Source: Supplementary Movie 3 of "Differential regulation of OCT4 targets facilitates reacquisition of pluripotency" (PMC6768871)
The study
The authors let mouse secondary induced pluripotent stem cells differentiate for set times by removing 2i/LIF, then reseed them as single cells in pluripotency-supporting medium and test whether they return to the pluripotent state, with or without doxycycline-induced Oct4, Sox2, Klf4 and c-Myc (OSKM).

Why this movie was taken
It follows cells differentiated for 48 h, then reseeded at very low density on mouse embryonic fibroblast feeders in serum/LIF with doxycycline (OSKM on). Red is constitutive nuclear RFP, carried by all the reseeded cells. Green in the live frames is GFP from one Nanog allele, a pluripotency reporter; in the last frame, labelled "96 hrs staining", green is NANOG antibody staining after fixation. One panel, a stitched 5 × 5 field (×20); straight dark lines are likely tile seams. Imaged at 0, 12, 24, 36, 48, 72 and 96 h, then after staining. Live imaging began about 6 h after seeding; whether the printed 0 h is that moment is not stated. No scale bar.

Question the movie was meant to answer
How do individual reseeded cells and the colonies they form behave over 96 h, and which of them, if any, show Nanog reporter signal or NANOG staining?

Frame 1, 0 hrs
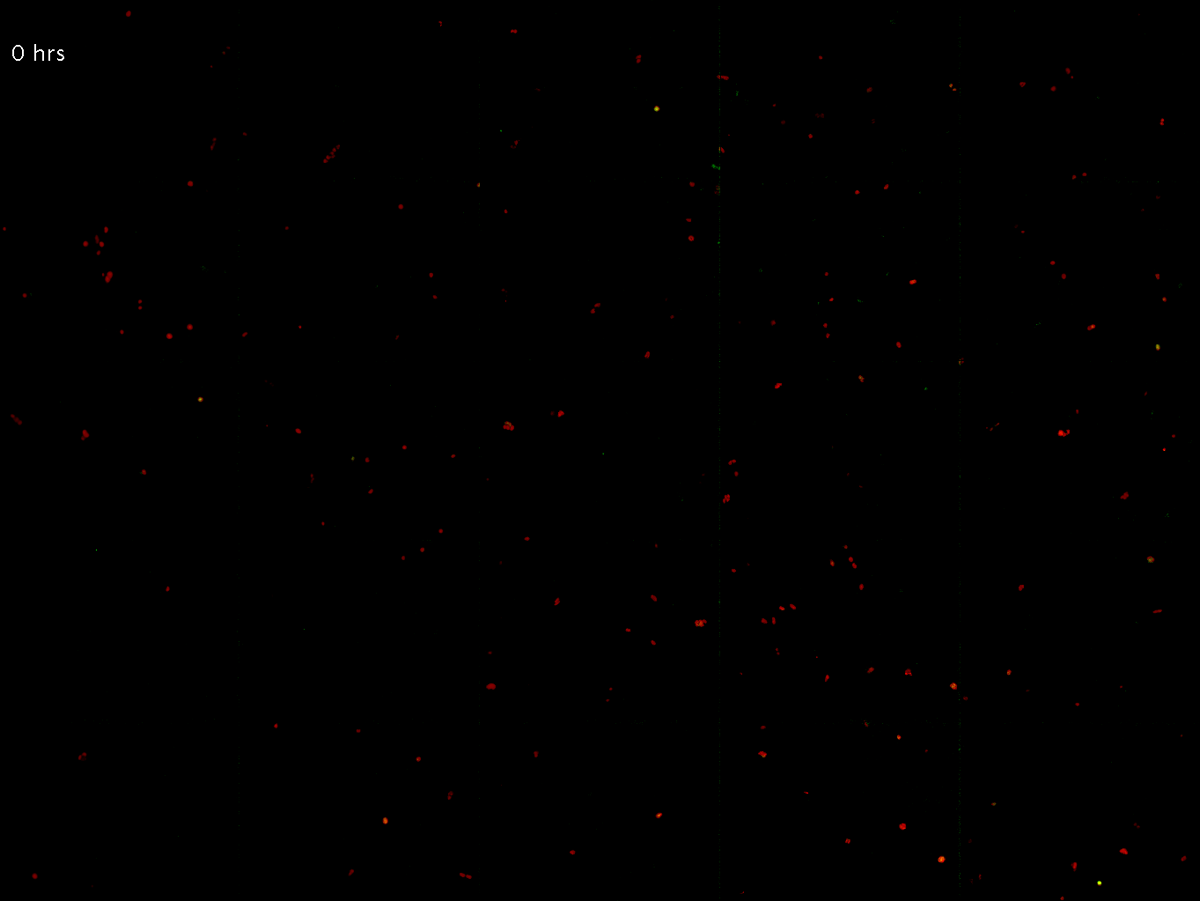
Mouse pluripotent cells hold their identity through a self-reinforcing circuit of Oct4, Sox2, Nanog and partner factors, which LIF–STAT3 signalling supports. Removing 2i/LIF lets ERK signalling and differentiation cues dismantle that circuit; in other work on 2i withdrawal, Nanog is among the first transcripts to fall and naive-factor mRNAs are gone by 48 h (PMC5399622). These cells had 48 h of differentiation, then were separated and placed on feeder fibroblasts, which supply matrix and more LIF and, lacking RFP, go unseen here. Doxycycline now drives OSKM from transgenes, a set that omits Nanog, so the GFP reporter asks whether the cell's own Nanog locus is on. The experiment tests which cells survive, divide and regain that state.

At this point the population is mostly isolated cells: RFP marks roughly 165 scattered objects, with some pairs and a few small groups that could be recent divisions, incompletely separated cells or chance neighbours. Most show no detectable Nanog-GFP, consistent with a largely silenced reporter. Some 10–20% carry GFP over RFP, mostly weak but bright in a few, which could be GFP persisting from before differentiation, cells that never fully left pluripotency, or autofluorescence from dying cells. Signal without RFP is partly tile seams, background or debris, but some of it could be cells with dim RFP. Whether any of these cells can found a colony is still open.

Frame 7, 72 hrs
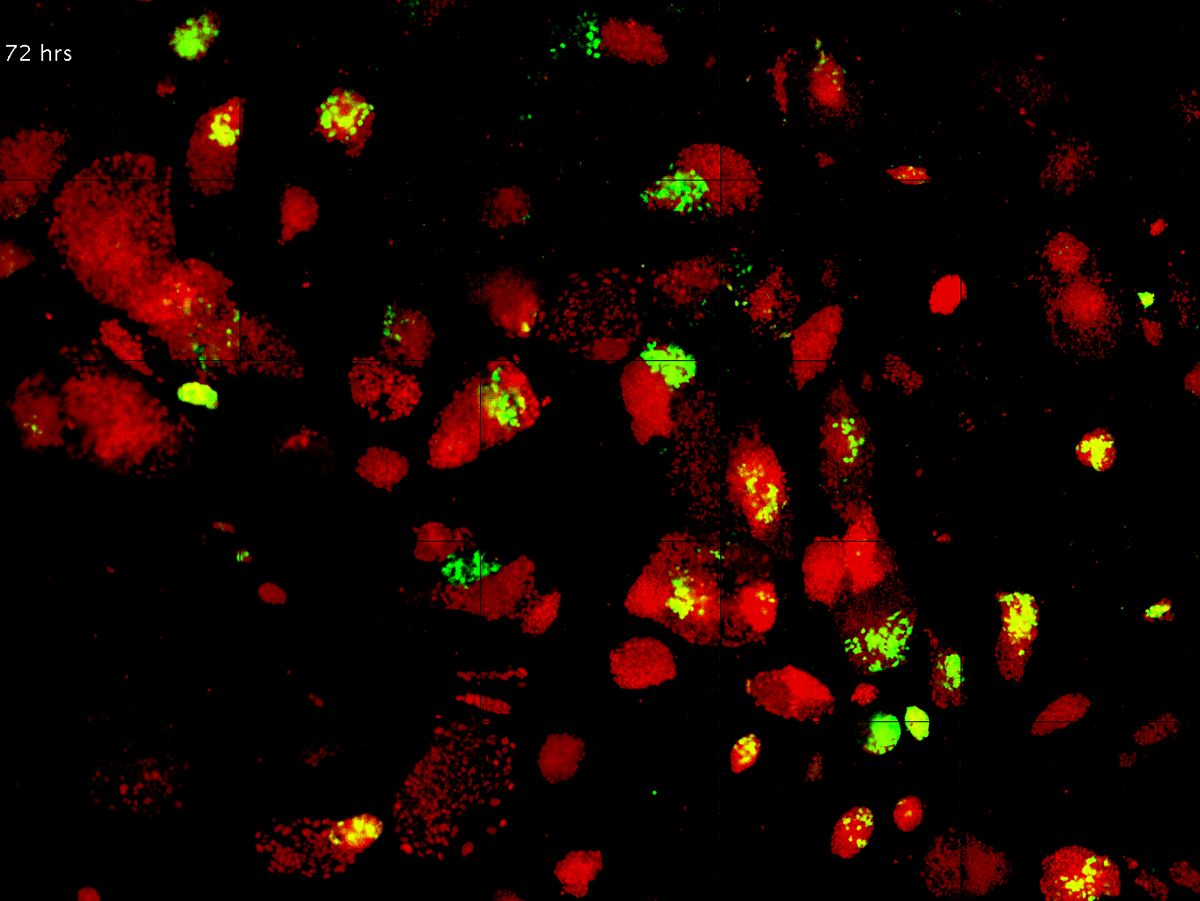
Over these three days the reseeded cells build colonies and, in a subset, the Nanog locus switches on early. RFP-covered area doubles about every 12 h up to 48 h and a little more slowly afterwards, near the 11–14 h cycle reported for mouse ES cells in serum/LIF (PMC6541595). At that pace one founder gives about 60 cells in 72 h, so the colonies with probably well over a hundred began as several cells, grew faster or fused. Other sites hold only small groups, and many isolated RFP cells seen at 48 h are gone by 72 h, probably detached or dead.

Nanog-GFP appears in a few small groups by 12–24 h, then brightens sharply between 24 and 36 h. At 48 h about two fifths of sizeable colonies carry clear GFP, nearly all of them already positive at 36 h. Division would have diluted leftover GFP, so these cells are making it. One small, uniformly positive colony traces back to a cell already GFP-positive at 0 h, so its founder may never have lost Nanog.

Many 72 h patches come from fusion: several compact GFP-positive colonies stood beside separate GFP-negative ones at 48 h and have since joined them. Others, including a lone group already mosaic by 18 h, vary internally, so daughters can differ in reporter state. GFP falls from about a fifth to an eighth of the labelled area between 48 and 72 h because negative cells expand faster and some weakly positive colonies fade, although a display change could hide weak signal. Several large colonies show little or no GFP, so proliferation under OSKM does not require visible reporter activation.

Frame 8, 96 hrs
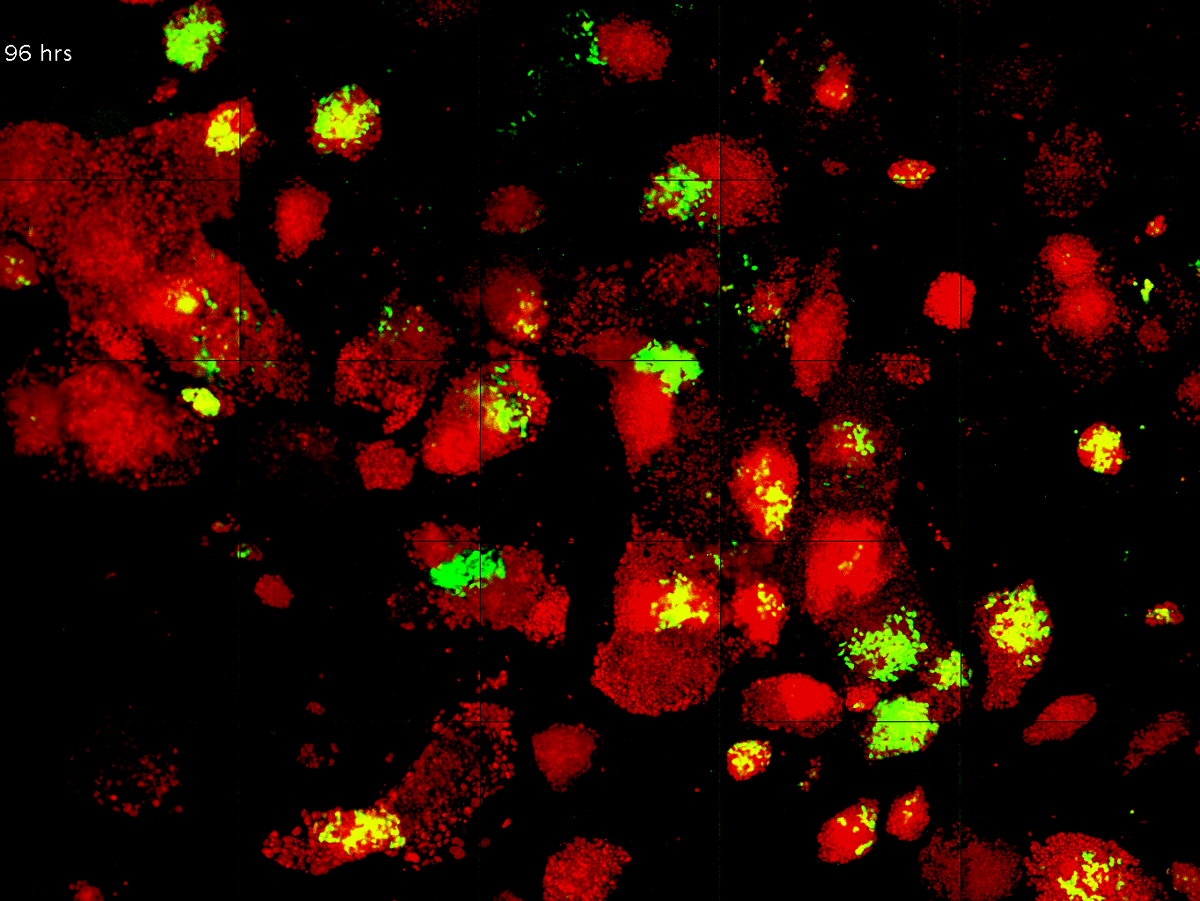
The Nanog-positive state is holding and expanding in step with the rest of the population: GFP-covered area grows about 1.7-fold and RFP-covered area about 1.6-fold, so the positive share stays near an eighth. Most GFP patches persist in the same part of the same colony and many are larger. Daughters probably inherit an active locus, but frames 24 h apart cannot separate division of positive cells from new activation beside them or loss elsewhere. A little reactivation looks new or stronger, as in one compact, strongly RFP-positive colony that had barely a speck and now carries a short GFP streak. Several large colonies stay GFP-negative despite another day of OSKM.

Colonies are also still merging. Several at one edge have joined into a broad, mostly negative sheet that now abuts a GFP-rich colony, and two small GFP-rich neighbours have become one positive colony, so a single outline need not mean one founder. Covered area rose about threefold in the previous 24 h but far less now, suggesting slower net growth, cell loss, upward piling or crowding between touching colonies. Loose RFP cells spread between colonies, nearly all GFP-negative, perhaps still differentiating or only partly reprogrammed.

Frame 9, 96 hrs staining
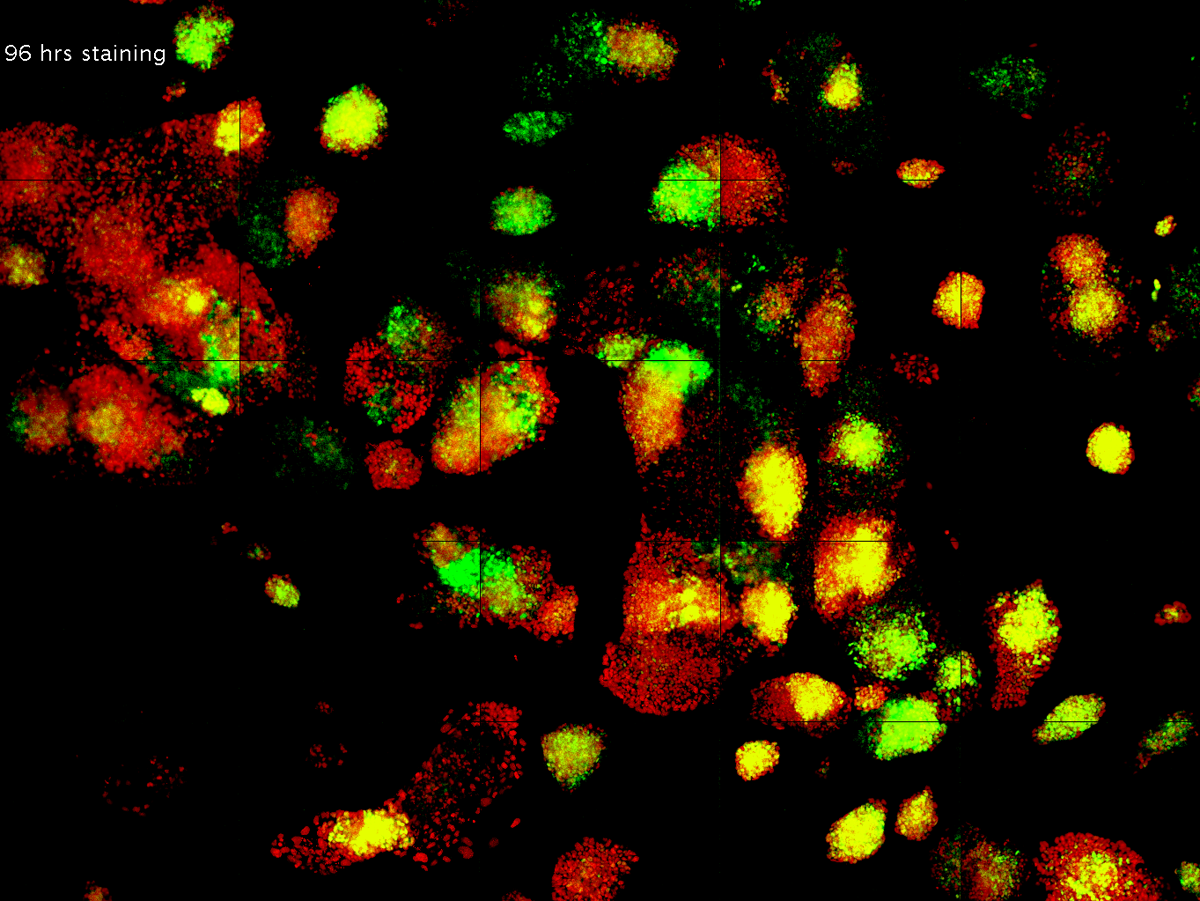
NANOG protein proves far more widespread than the Nanog-GFP reporter suggested: the stained area is roughly two and a half to three times the live GFP area. This is a change of readout on essentially the same colonies, not a sudden wave of reactivation. Over 90% of the GFP-positive area stains, but so do many compact colonies that showed little or no GFP, and the colony with only a short GFP streak is NANOG-positive through most of its core. OSKM lacks Nanog, so this protein should come from the cells' own locus. The reporter probably misses cells because it reads one allele, GFP lags activation, or its allele is silenced; in other Nanog knock-in lines, reporter and Nanog also match poorly (PMC5479053). Antibody amplification may reveal weaker expression, and residual GFP may add signal.

Recovery is therefore broad but uneven, and four outcomes sit side by side: GFP-positive colonies, GFP-mixed colonies, GFP-negative colonies with NANOG, and GFP-negative colonies without it. Loosely spread RFP cells, many colony margins and most of the merged sheet stay weak or negative, as do a few large, dense colonies or colony halves, probably still differentiated or partly reprogrammed, although thick centres also stack more signal. Some NANOG-positive groups have little RFP, perhaps from transgene silencing. Staining alone does not prove functional pluripotency.

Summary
Pluripotency rests on a self-reinforcing gene network that includes Oct4, Sox2 and Nanog. These cells spent 48 h without the signals that support it, then were reseeded with LIF, feeders and OSKM. OSKM lacks Nanog, so Nanog signal reports the cells' own locus. At 0 h most were isolated RFP-positive cells without detectable reporter, apart from a 10–20% positive minority. RFP-covered area then doubled about every 12 h up to 48 h. Nanog-GFP appeared in a few small groups by 12–24 h and brightened sharply by 36 h; at 48 h about two fifths of sizeable colonies carried it. From 48 to 72 h GFP-negative cells expanded faster, some weak GFP faded, and GFP-positive colonies fused with negative neighbours, producing many of the mixed colonies. From 72 to 96 h positive and negative areas grew in step, most patches persisted, and merging continued. Antibody staining then revealed NANOG over roughly two and a half to three times the GFP area, including many GFP-poor compact colonies. Loosely spread RFP cells, many margins and most of the merged sheet remained weak or negative. Recovery was therefore broad but uneven, and live GFP underestimated it.

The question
The movie answers largely. Many reseeded cells divide into colonies of very different size and compactness. Those that show the reporter mostly do so by 36–48 h, while still small, and at least one positive colony traces to a cell already GFP-positive at 0 h. The staining frame shows NANOG in most GFP-positive cells and in many colonies with little GFP, but weakly or not at all in many dispersed cells and a few large colonies. The frames cannot give the fraction of founders that recovered: links from 0 to 12 h are often ambiguous, colonies fuse after 48 h, some cells were lost, and a few may never have lost Nanog. This movie has no minus-doxycycline comparison; in the companion film without doxycycline only a few lineages gain GFP, and after 96 h of differentiation with doxycycline neither large colonies nor Nanog signal appear. None of them tests functional pluripotency.

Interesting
NANOG-positive groups with little RFP appear in the staining frame, one where live RFP was undetectable from 48 h. RFP-poor positive colonies also occur in the companion film of undifferentiated cells. The RFP transgene may be silenced in pluripotent cells, or the cells may be RFP-negative contaminants. Fairly sure of the pattern, unsure of the cause; sort these cells and genotype the RFP transgene.

NANOG tends to follow compactness: tight colonies often stain and loose RFP-positive fields mostly do not, but some dense colonies stay negative and some loose, RFP-poor groups stain. Adhesion, perhaps through E-cadherin, could support recovery, or recovery could cause compaction; thickness exaggerates the difference. Moderately sure of the association; use confocal sections and E-cadherin blocking.

GFP often fills one side of a colony, and the patch persists from 72 to 96 h. At several sites the two sides were separate colonies at 48 h, so fusion of unlike founders explains them; a lone group mosaic by 18 h suggests switching within a lineage or monoallelic reporter silencing as well. Sure of the fusions, unsure how common each route is; combine multicolour clonal barcoding with frequent imaging and a two-allele Nanog reporter.

